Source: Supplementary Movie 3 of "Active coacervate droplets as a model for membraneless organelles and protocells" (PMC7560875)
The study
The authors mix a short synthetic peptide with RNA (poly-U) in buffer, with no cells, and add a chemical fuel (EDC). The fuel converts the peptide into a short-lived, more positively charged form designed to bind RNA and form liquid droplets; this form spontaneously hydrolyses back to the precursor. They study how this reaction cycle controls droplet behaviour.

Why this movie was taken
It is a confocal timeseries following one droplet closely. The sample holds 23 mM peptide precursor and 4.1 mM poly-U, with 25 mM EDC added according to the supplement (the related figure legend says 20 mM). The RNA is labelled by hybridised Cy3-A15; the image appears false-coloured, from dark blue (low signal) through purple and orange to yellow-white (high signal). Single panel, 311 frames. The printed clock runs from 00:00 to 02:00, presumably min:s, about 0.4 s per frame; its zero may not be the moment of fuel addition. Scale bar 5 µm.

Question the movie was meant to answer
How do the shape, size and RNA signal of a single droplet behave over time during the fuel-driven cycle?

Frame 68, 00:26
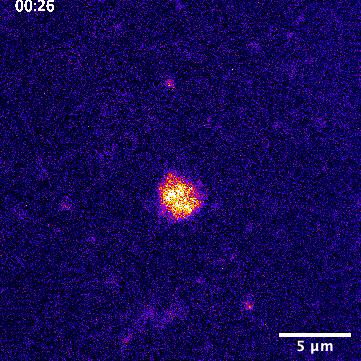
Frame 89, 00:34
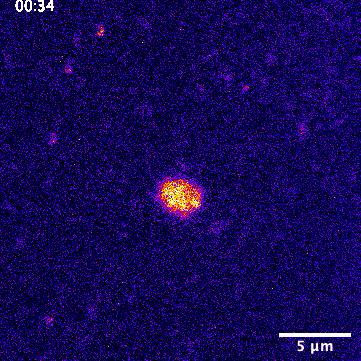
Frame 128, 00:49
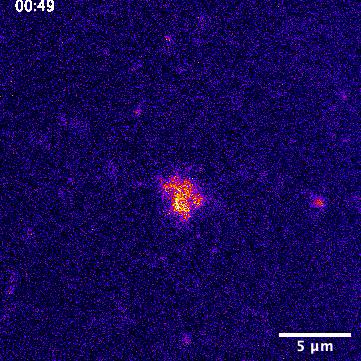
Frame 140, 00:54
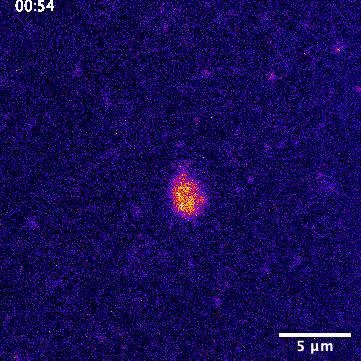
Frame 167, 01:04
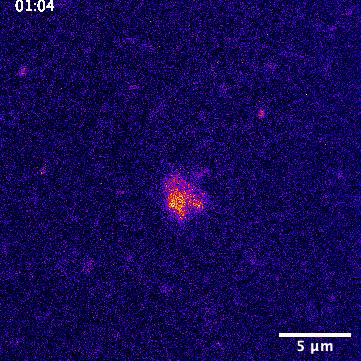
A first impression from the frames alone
One side lobe recurs at the same place for nearly 40 s, as if the droplet remembers its shape. Seen: at 00:27 the flank carries a bright lobe set off by a dimmer seam. A lobe in about the same position and orientation is visible at 00:30, 00:37, 00:41, 00:44, 00:48 and 00:49. It is small at 00:54 and is set off again by a dim gap at 01:04, while Cy3-A15 falls by about half. Known: a simple micrometre-sized liquid droplet should erase such a lobe and seam well within this time. Inference: the droplet probably holds a lasting domain that mixes poorly with the rest, either a denser or gelled RNA region or an adhered condensate that never fused. The notes treat each lobe as a separate event; one persistent domain explains them more simply and would give the later break-up a predetermined seam.

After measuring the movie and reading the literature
One dissolving RNA droplet keeps its lumps
In one filmed peptide-RNA droplet that is dissolving, bumps on the edge stay in nearly the same places for about 35 to 40 seconds instead of rounding up; whether this is because the droplet has become gel-like was not tested.

A small liquid droplet should pull itself round. Early in this fuel cycle a touching pair becomes one egg-shaped body in about 4 s (Fig. 4b, one printed example). Does a side lobe on the dissolving droplet last far longer, and does it mark one lasting internal domain?

Missing tests first: bleaching, two-colour RNA and z-stacks cannot be done on these files, so the cause is untested. The check in other movies was mixed.

The lobe is real in this one droplet. With every frame centred, the rim shows a near-continuous stripe at 0-30° from frame 71 to about 169. A peak of at least 2 px is present in 30 of 32 blocks, with noise of 0.22 px. A simulated round droplet gives none and a simulated lobed one gives them always. The lobe shrinks at frames 133-157, so re-formation at the same site remains possible. RNA signal fell by about half.

Several results count against the first reading. An upper lobe is present in 32 of 32 blocks and a lower one in about 21, so the side lobe is not unique. The dim seam is clear (mostly 12-21%) only until about frame 120; the gap reported at 01:04 is not confirmed. The lobe is gone by frame 175 with no piece seen splitting along the seam. Shape correlation falls to 0.42 at 12 s and 0.21 at 19 s, and the internal brightness pattern to 0.06. 'One domain with a predetermined seam' is not supported; 'one droplet that stays lobed for tens of seconds' is.

In Movie 4, 2 of 6 strongly lobed tracks kept their shape and 4 did not. The clearest is a hook that stayed in place for about 72 s, so attachment to glass may explain it; the other stretches late. Movie 2 droplets are rounder on average, but 3 of 16 printed tracks scored above the main droplet at 12 s and were not inspected. Movie 2 also has RNA-poor pockets lasting tens of seconds in round droplets, so the seam may be such a pocket.

I favour a heterogeneous, slowly relaxing RNA-rich material (about 45%, inferred) over a fluid with almost no tension (about 25%). Fast pU diffusion in a related system argues against a gel.

The paper reports lost roundness and protrusions, not their persistence. The same lab later described solid long-pU speckles that outlive droplets. What remains is a timed, single-droplet example: a new case of a known kind.

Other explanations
Exclusive alternatives for the outline:
(1) Still fluid, but tension close to zero near dissolution, so rounding is slow (about 25%). For: shape loss accompanies RNA loss; the non-persistent lobed Movie 4 bodies. Against: compact bright points and fixed outline of one Movie 4 body. Needs FRAP.
(2) Fresh protrusions re-forming at about the same place (about 12%). For: weak stretch at frames 133-157 and two missing blocks. Against: otherwise continuous stripe.
(3) Pinning to the coated glass (about 10% as sole cause). For: centroid wanders only about 1 µm; the best Movie 4 repeat is immobile. Against: the side lobe changes angle by about 60-80° before frame 73.
(4) Adhered, unfused second droplet (about 8%). For: some late contacts in Movie 2 do not fuse and the paper says fusion becomes less apparent. Against: stripe predates frame 71; no arrival and merging seen at the flank.
For the seam alone: a small RNA-poor pocket or vacuole is at least as likely as a domain boundary. Movie 2 shows such pockets beside bright material for tens of seconds in round droplets, so poor mixing of brightness alone does not prove a gel.
Noise, saturation or compression: rejected for the lobe by the simulated disk and saturation of about 1.5% or less from frame 71; the later seam values are not above background.

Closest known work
Nearest: PMC13485242 (opened), same lab, related peptide and pU: non-uniform breakup after vacuoles, which it says earlier work attributed to polydisperse pU forming 'solid speckles of long pU' that outlive the mother droplet. Same: lasting RNA-rich solid patches in dissolving droplets. Left as new: only the timed angular persistence of lobes in one droplet. The probable earlier source (its ref. 34, Wenisch et al., Chem 2025) was not found in PMC and not read, so it may already contain this.
PMC9828839 (opened): pU shell swells, detaches and fragments late; FRAP shows relatively fluid pU. Differs: two polyanions; counts against a gel.
PMC13031873 (opened): A30 hybridisation lowers poly-U mobility; G-rich DNA traps droplets and impairs fusion. Differs: added DNA.
Seen only in search results: PMC8924231, PMC9156751, PMC9706566, PMC10667521 (arrested or ageing condensates).

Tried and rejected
Noise as cause of the lobe: rejected. Rotation hiding or faking recurrence: small. Seam lasting the whole 40 s: not supported after about frame 120. Single unique domain: rejected, three lobes. Seam as the line of later breakup: no split along it seen. Arrival of the 27-31 s fragment as origin: no merging seen. Persistence as a general rule in Movie 4: rejected, 4 of 6 lobed tracks did not keep shape. Movie 2 as a clean negative: not achieved, 3 of 16 printed tracks scored above the main droplet. First Movie 4 tracker gave 5 tracks, two of them a printed overlay; replaced.

